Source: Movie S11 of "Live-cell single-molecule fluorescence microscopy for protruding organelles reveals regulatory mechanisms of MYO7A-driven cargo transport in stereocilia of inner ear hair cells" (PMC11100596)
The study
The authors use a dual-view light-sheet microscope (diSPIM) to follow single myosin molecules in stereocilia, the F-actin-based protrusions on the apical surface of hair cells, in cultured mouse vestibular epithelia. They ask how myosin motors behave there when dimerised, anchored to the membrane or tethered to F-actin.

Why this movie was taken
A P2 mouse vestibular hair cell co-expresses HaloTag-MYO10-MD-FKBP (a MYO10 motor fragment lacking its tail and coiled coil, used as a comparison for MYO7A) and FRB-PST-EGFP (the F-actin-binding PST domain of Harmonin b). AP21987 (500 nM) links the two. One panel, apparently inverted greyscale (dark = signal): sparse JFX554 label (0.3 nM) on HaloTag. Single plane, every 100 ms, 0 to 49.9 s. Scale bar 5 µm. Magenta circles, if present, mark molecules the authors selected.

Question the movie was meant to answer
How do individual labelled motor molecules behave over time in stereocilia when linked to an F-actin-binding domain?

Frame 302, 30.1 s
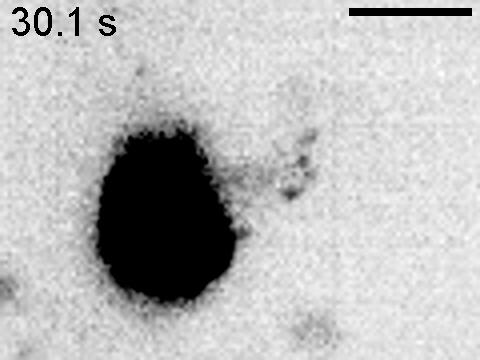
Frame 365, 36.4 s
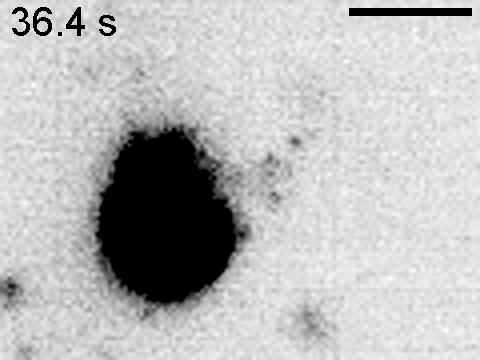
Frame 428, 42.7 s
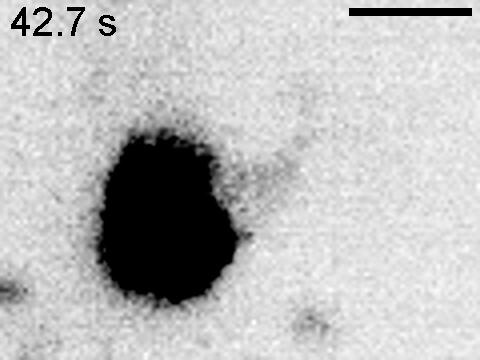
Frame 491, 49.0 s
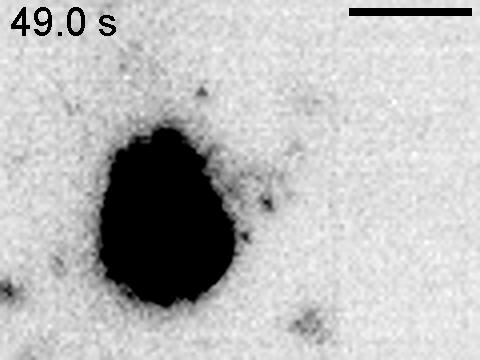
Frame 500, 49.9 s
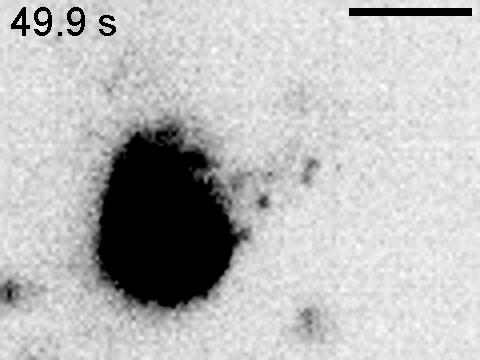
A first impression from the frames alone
One distal position is occupied by motor again and again over about 17 s. Seen: the notes list several separate visits here, but the contact sheets place them within about 0.2-0.3 µm of one position at about 32.7, 36.4, 37.0, 38.4, 39.9, 41.3, 44.1, 45.6 s and, slightly closer to the cell body, at 47.0-49.0 s. Gaps of seconds separate some visits. The long hold that ended at 35.1 s lay only about 0.5 µm farther out on the same line. Repeated capture at one place, while motors elsewhere move freely, suggests a property of the stereocilium and not only of each molecule. Inference: the site could be the tip of a shorter stereocilium, a dense patch of free actin sites for PST, or a tip-link-associated density; native harmonin b is known at the upper tip-link density, but isolated PST lacks most of its partner-binding domains. Long dye dark states of a single molecule are the main alternative.

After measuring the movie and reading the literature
Motor site almost always occupied, not revisited
In one hair cell, a spot on the sensory protrusions that seemed to be revisited by motor molecules after gaps of seconds is in fact occupied almost without a break by slow or nearly stationary motor signal, which is ordinary for motors tied to actin.

Tests that could not be run come first: no actin, PST, tip-link or second-dye channel exists in this movie, so neither the cause nor the tip assignment is tested, and the cross-movie comparison was uninformative. Everything below concerns one site in one cell.

Vestibular hair cells carry actin-filled stereocilia. Here a MYO10 motor head was chemically linked to PST, an actin-binding piece of harmonin b. The first reader saw spots return to one distal place over about 17 s, with gaps of seconds, and proposed a capture site.

The place is real. It lies 2.7 µm along a line through the bundle, 0.56 µm nearer the cell than a spot held until 35.1 s, and has the highest occupancy of 260 bundle sites in frames 353-500. The gaps are mostly not real: a local peak lies within 0.25 µm in 90% of 148 frames, with no gap above 0.3 s; at 0.16 µm the figure is 67% and 0.9 s. Contact sheets thinned a flickering band into visits. Against this, if only bright signal counts, gaps of 1.6-2.0 s return, and my first, looser threshold test was passed by 9 of 260 sites. Bright molecules arriving over a dim occupied site are therefore possible.

The signal wanders by about 0.25 µm. It is an immobile, diffraction-sized spot in frames 394-421, then half as bright and 0.17 µm more distal in 432-450. Inner and outer positions are lit together in 32 of 256 frames: at least two dyes on the line, though not proof of two at this site.

I conclude, at about 60%, that slow or stationary tethered motors reside in a distal zone. A trap is not needed: a simulated walker with diffusion of 0.003-0.01 µm²/s reproduces the occupancy, while 0.03 and above do not. Two other sites were equally persistent earlier. A structural trap stays possible but untested.

The paper gives the ordinary frame: PST-tethered motors make steps of 100-200 nm, and MYO10-MD forms blobs at stereocilia tips after AP21987. Its kymogram seems to end near 35 s, before this window. The nearest other opened paper, PMC5077179, shows single myosin 10 stalling in filopodia and confined at tips. What is left as new is one occupancy number. Dual-colour labels with actin and tip markers would be needed to go further.

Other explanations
(1) Sampling effect: contact sheets about 1.4 s apart turned a flickering band into visits. About 80% as the source of the reported gaps. Against: at high brightness cut-offs, gaps of 1.6-2.0 s exist.
(2) One dye dark for seconds: about 7% for the whole band. Against: longest gap 0.3 s at 0.25 µm radius, shifted positions and unequal brightness. A and B lit together show two dyes on the line, not two dyes at B, so one slow molecule at B is not excluded for shorter stretches.
(3) Molecule slid back from A to B at frames 352-354: about 15% for the start of the band. For: A is lost as B becomes the brightest peak. Against: separate peaks at A and B before (18 frames), and weak A signal after.
(4) Special structural trap (PST-rich patch, tip-link density, short tip): about 10%. For: B has the highest strict occupancy of 260 sites. Against: slow motion alone reproduces it; (295,193) and (307,137) were equally strong in frames 245-352, 0.83 and 0.81.
(5) Haze or an out-of-focus spot: about 10%, mainly for frames 456-500. Not for 365-450.
(6) Drift: unlikely; outline moves about 1-4 px over frames 301-500, apart from a 9 px flicker of one edge.

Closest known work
Nearest opened: PMC11100596 (source): same construct, stationary and step-wise trajectories, tip accumulation. Left as new: only an occupancy number for one site in one cell.
PMC12402077 (opened, selected passages; published version): step-wise movement when tethered, positions held for long, MYO10-MD tip accumulation with membrane anchoring. No repeated-site analysis in the passages read.
PMC5077179 (opened, selected passages): single GFP-myosin 10 in filopodia stalls, diffuses and becomes confined to a point at the tip. Differs: filopodia, no PST tether.
PMC11527427 (not opened, abstract only): hundreds of Myo10 at filopodial tips, possible traffic jams. Differs: ensemble counts.

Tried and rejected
Background-threshold occupancy as the main proof: demoted, since 9 of 260 bundle sites also pass; a local-peak test replaced it. Cross-movie hotspot comparison: uninformative. Cell-body centroid as drift reference: body saturated and bleaching, so outline limits were used. Counting molecules from brightness: rejected, as focus and contrast scaling are unknown; Fig. 1c shows one- and two-dye classes but not on this scale. The diffusion test is a one-walker simulation with assumed bounds and a start at B, which favours B. Not possible here: two-dye imaging, phalloidin, EPS8 or CDH23 registration.

